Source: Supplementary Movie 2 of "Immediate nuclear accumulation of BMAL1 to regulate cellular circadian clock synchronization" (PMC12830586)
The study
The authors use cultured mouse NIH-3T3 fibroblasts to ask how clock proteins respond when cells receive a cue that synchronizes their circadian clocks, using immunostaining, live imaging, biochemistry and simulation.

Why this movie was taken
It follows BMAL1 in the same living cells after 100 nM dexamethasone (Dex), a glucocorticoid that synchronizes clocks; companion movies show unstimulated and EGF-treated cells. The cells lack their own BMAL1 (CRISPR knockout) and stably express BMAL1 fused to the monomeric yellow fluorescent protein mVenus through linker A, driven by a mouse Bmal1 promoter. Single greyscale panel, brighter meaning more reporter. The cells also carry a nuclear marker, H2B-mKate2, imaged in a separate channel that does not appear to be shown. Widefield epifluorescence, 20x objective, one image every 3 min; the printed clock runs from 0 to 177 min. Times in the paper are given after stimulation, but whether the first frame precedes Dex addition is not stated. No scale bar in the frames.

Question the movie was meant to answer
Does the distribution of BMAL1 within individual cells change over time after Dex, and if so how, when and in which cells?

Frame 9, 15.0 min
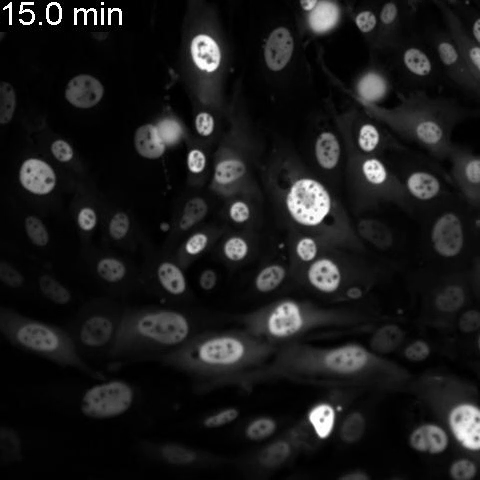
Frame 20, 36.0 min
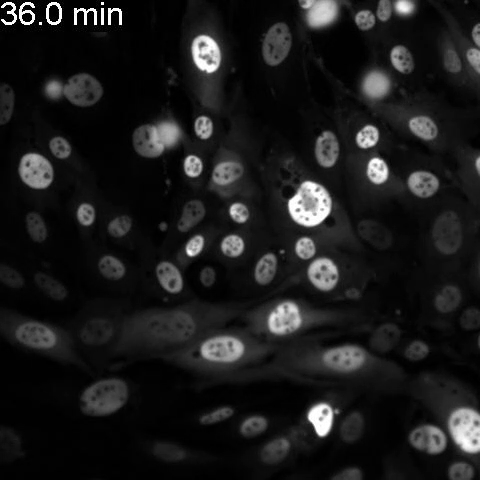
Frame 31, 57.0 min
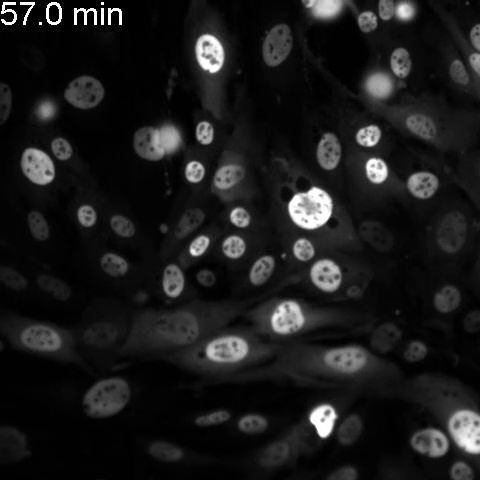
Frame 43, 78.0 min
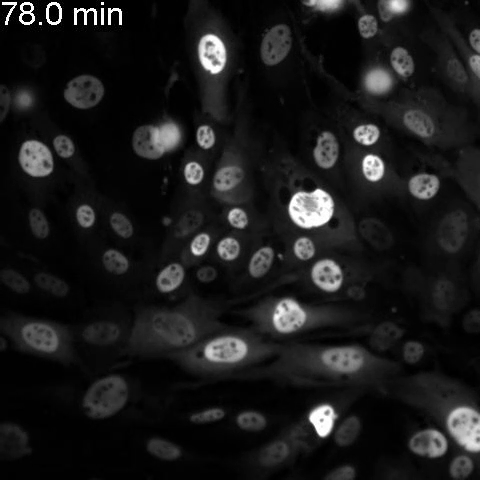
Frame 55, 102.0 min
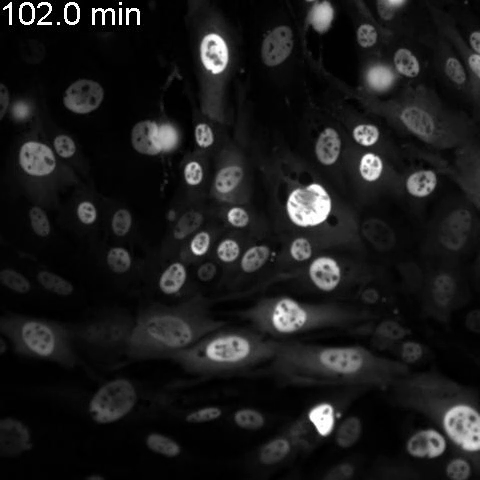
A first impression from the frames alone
Single nuclei dump BMAL1 within one or two 3-min intervals and refill over tens of minutes to about two hours. Seen: the lobed spindle cell falls at 15 min and stays mixed until roughly 130-147 min. The small cell beside the giant cell falls between 111 and 114 min, and the bottom spindle cell between 168 and 171 min. Nuclear outlines and BMAL1-poor islands persist, and the cytoplasm brightens as the nucleus dims. My earlier notes found the summed signal unchanged in the clearest cells, so this is relocation. Known: a BMAL1-mVenus fusion is too large for easy passive passage through pores. Inference: the asymmetry suggests a sudden opening or a switch-like export burst followed by ordinary import. A population average would hide it, because only a minority of cells switch at a time.

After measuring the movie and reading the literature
Single nuclei suddenly lose BMAL1; some refill
In all three of the paper's movies, with or without a drug, an occasional non-dividing nucleus abruptly loses a fifth to three fifths of its BMAL1 (17 measured events in 15 nuclei) and in 10 of the 17 regains half the loss within 21-96 minutes, probably because its envelope breaks and reseals; one of the two cells arrowed in the paper's Dex figure as accumulating BMAL1 is a nucleus refilling after such a loss.

Limits first. The test that would settle cause, a rupture sensor or an inert nuclear protein beside BMAL1, cannot be run on these movies, and the H2B channel is absent. What follows separates what is seen from what is inferred.

Seen. All four cells named by the first reader lose nuclear BMAL1 abruptly. The lobed nucleus falls to 0.52 of its level by 15 min and 0.41 by 24 min, its cytoplasm brightens, and it later reaches 1.14 of its start. Across three movies I traced 17 events in 15 nuclei: all did 63% of their fall within 3-9 min, 11 lost at least a third, and 10 regained half the loss in 21-96 min. The bottom spindle is never seen to refill. Other nuclei are flat at those moments (median step 1.00-1.01), and falls with perinuclear gain outnumber the mirror event 23 to 0. Without the perinuclear criterion some sudden rises exist. Signal balance is clean in only 9 of 21 events, and in none of five unstimulated ones, so relocation without loss is shown for 7 Dex and 1 EGF cell, not for all.

Is it Dex? Not needed: 12 events with Dex, 6 unstimulated, 5 with EGF. With one movie each, a modest rate effect is untested.

Inferred. Abrupt one-way loss, slower refill and recurrence in at least three nuclei fit transient nuclear envelope rupture and repair, scored this way with NLS reporters and recurrent in wild-type mouse fibroblasts. I put it at 80%. YAP-like regulated exodus stays open. The first reader's 'sudden opening' is the better half of the interpretation; 'export burst' has no positive evidence. Overshoot in four unstimulated events and slow falls in a few cells are not explained by rupture alone.

Why it matters. The paper describes nuclear accumulation only. The lower Fig. 3b Dex arrow marks the lobed cell, already dim at '0 min'. Nineteen matched nuclei place that panel at movie clock 57 min and the next at about 87; later panels could not be timed. The loss is therefore outside the figure, 42-45 min before its zero, and the cell's 'accumulation' is at least partly recovery of what it had lost. Its refill quickens after about 75-90 min, so a Dex contribution is possible. This is one of two arrowed Dex cells; the population statistics were not re-tested.

Decisive test: an inert NLS protein of another colour with a BAF or cGAS sensor. If both proteins leave together, rupture; if only BMAL1 leaves, export.

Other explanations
1. BMAL1-specific export burst in an intact nucleus (about 10%). For: relocation, and YAP shows rapid exodus and re-entry over 0.5-2 h (PMC7486942). Against: losses of a third to nearly half in one 3-min interval in the clearest cells, one polar plume, presence without stimulus. Needs a second nuclear protein; cannot be excluded.
2. Calcium/contraction-driven nuclear squeeze without rupture (about 7%). For: abrupt and cell-specific; YAP precedent. Against: segmented area did not shrink by 20% or more in 16 of 17, but that area comes from BMAL1 itself and height and calcium are unmeasured.
3. Focus, lamp, bleaching or display artefact (under 2%). Against: neighbours flat at nine of nine event times, perinuclear gain, sharp islands. One true dark EGF frame at about 60 min (mean 36.1 to 24.5) was excluded.
4. Mitosis (under 1%). Against: outlines persist in the named cells.
5. Response to Dex. Against: present in unstimulated and EGF movies; if Fig. 3b zero is Dex addition, 5 of 10 dated Dex-movie events (five before clock 57 min, five after) precede it.

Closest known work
Nearest, opened (passages): PMC8657813, interphase ruptures in HT1080 cells scored by mCherry-NLS escape and re-accumulation. Same: form of the event. Differs: human cancer cells, inert reporter.
PMC13761373, opened (passages): repeated ruptures of single MEF nuclei with NLS-GFP, wild type included. Differs: blebs resolved, inert reporter.
PMC7486942, opened (passages): YAP exodus and re-entry over 0.5-2 h, calcium/actomyosin driven. Same: single-cell form and timescale; differs: read as regulated, epithelial cells.
PMC8750110, opened (passages): review citing Vargas 2012 and De Vos, which were not opened.
PMC6347605 (RAE1/NUP98 and BMAL1 shuttling) and PMC4150126 (MAN1 and BMAL1 transcription): abstracts only, neither describes sudden loss.
One search pairing rupture with BMAL1/clock found no such report. Left as new: such events seen with a clock protein, and one arrowed example of 'accumulation' being a refill.

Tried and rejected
First figure registration failed from a wrong start (about 9 px) and was redone. The first loose detector gave many segmentation errors and was replaced by criteria requiring stable area and ring gain. General conservation of signal was rejected as a claim (9 of 21 clean). A Dex-specific rate was not supported (12, 6, 5 events). The upper Dex arrow cell was not tracked cleanly: no claim. The right EGF arrow cell rises 90 to 201 over 0-45 min while its ring falls 30 to 19, compatible with refill or a true response; its past is unseen.

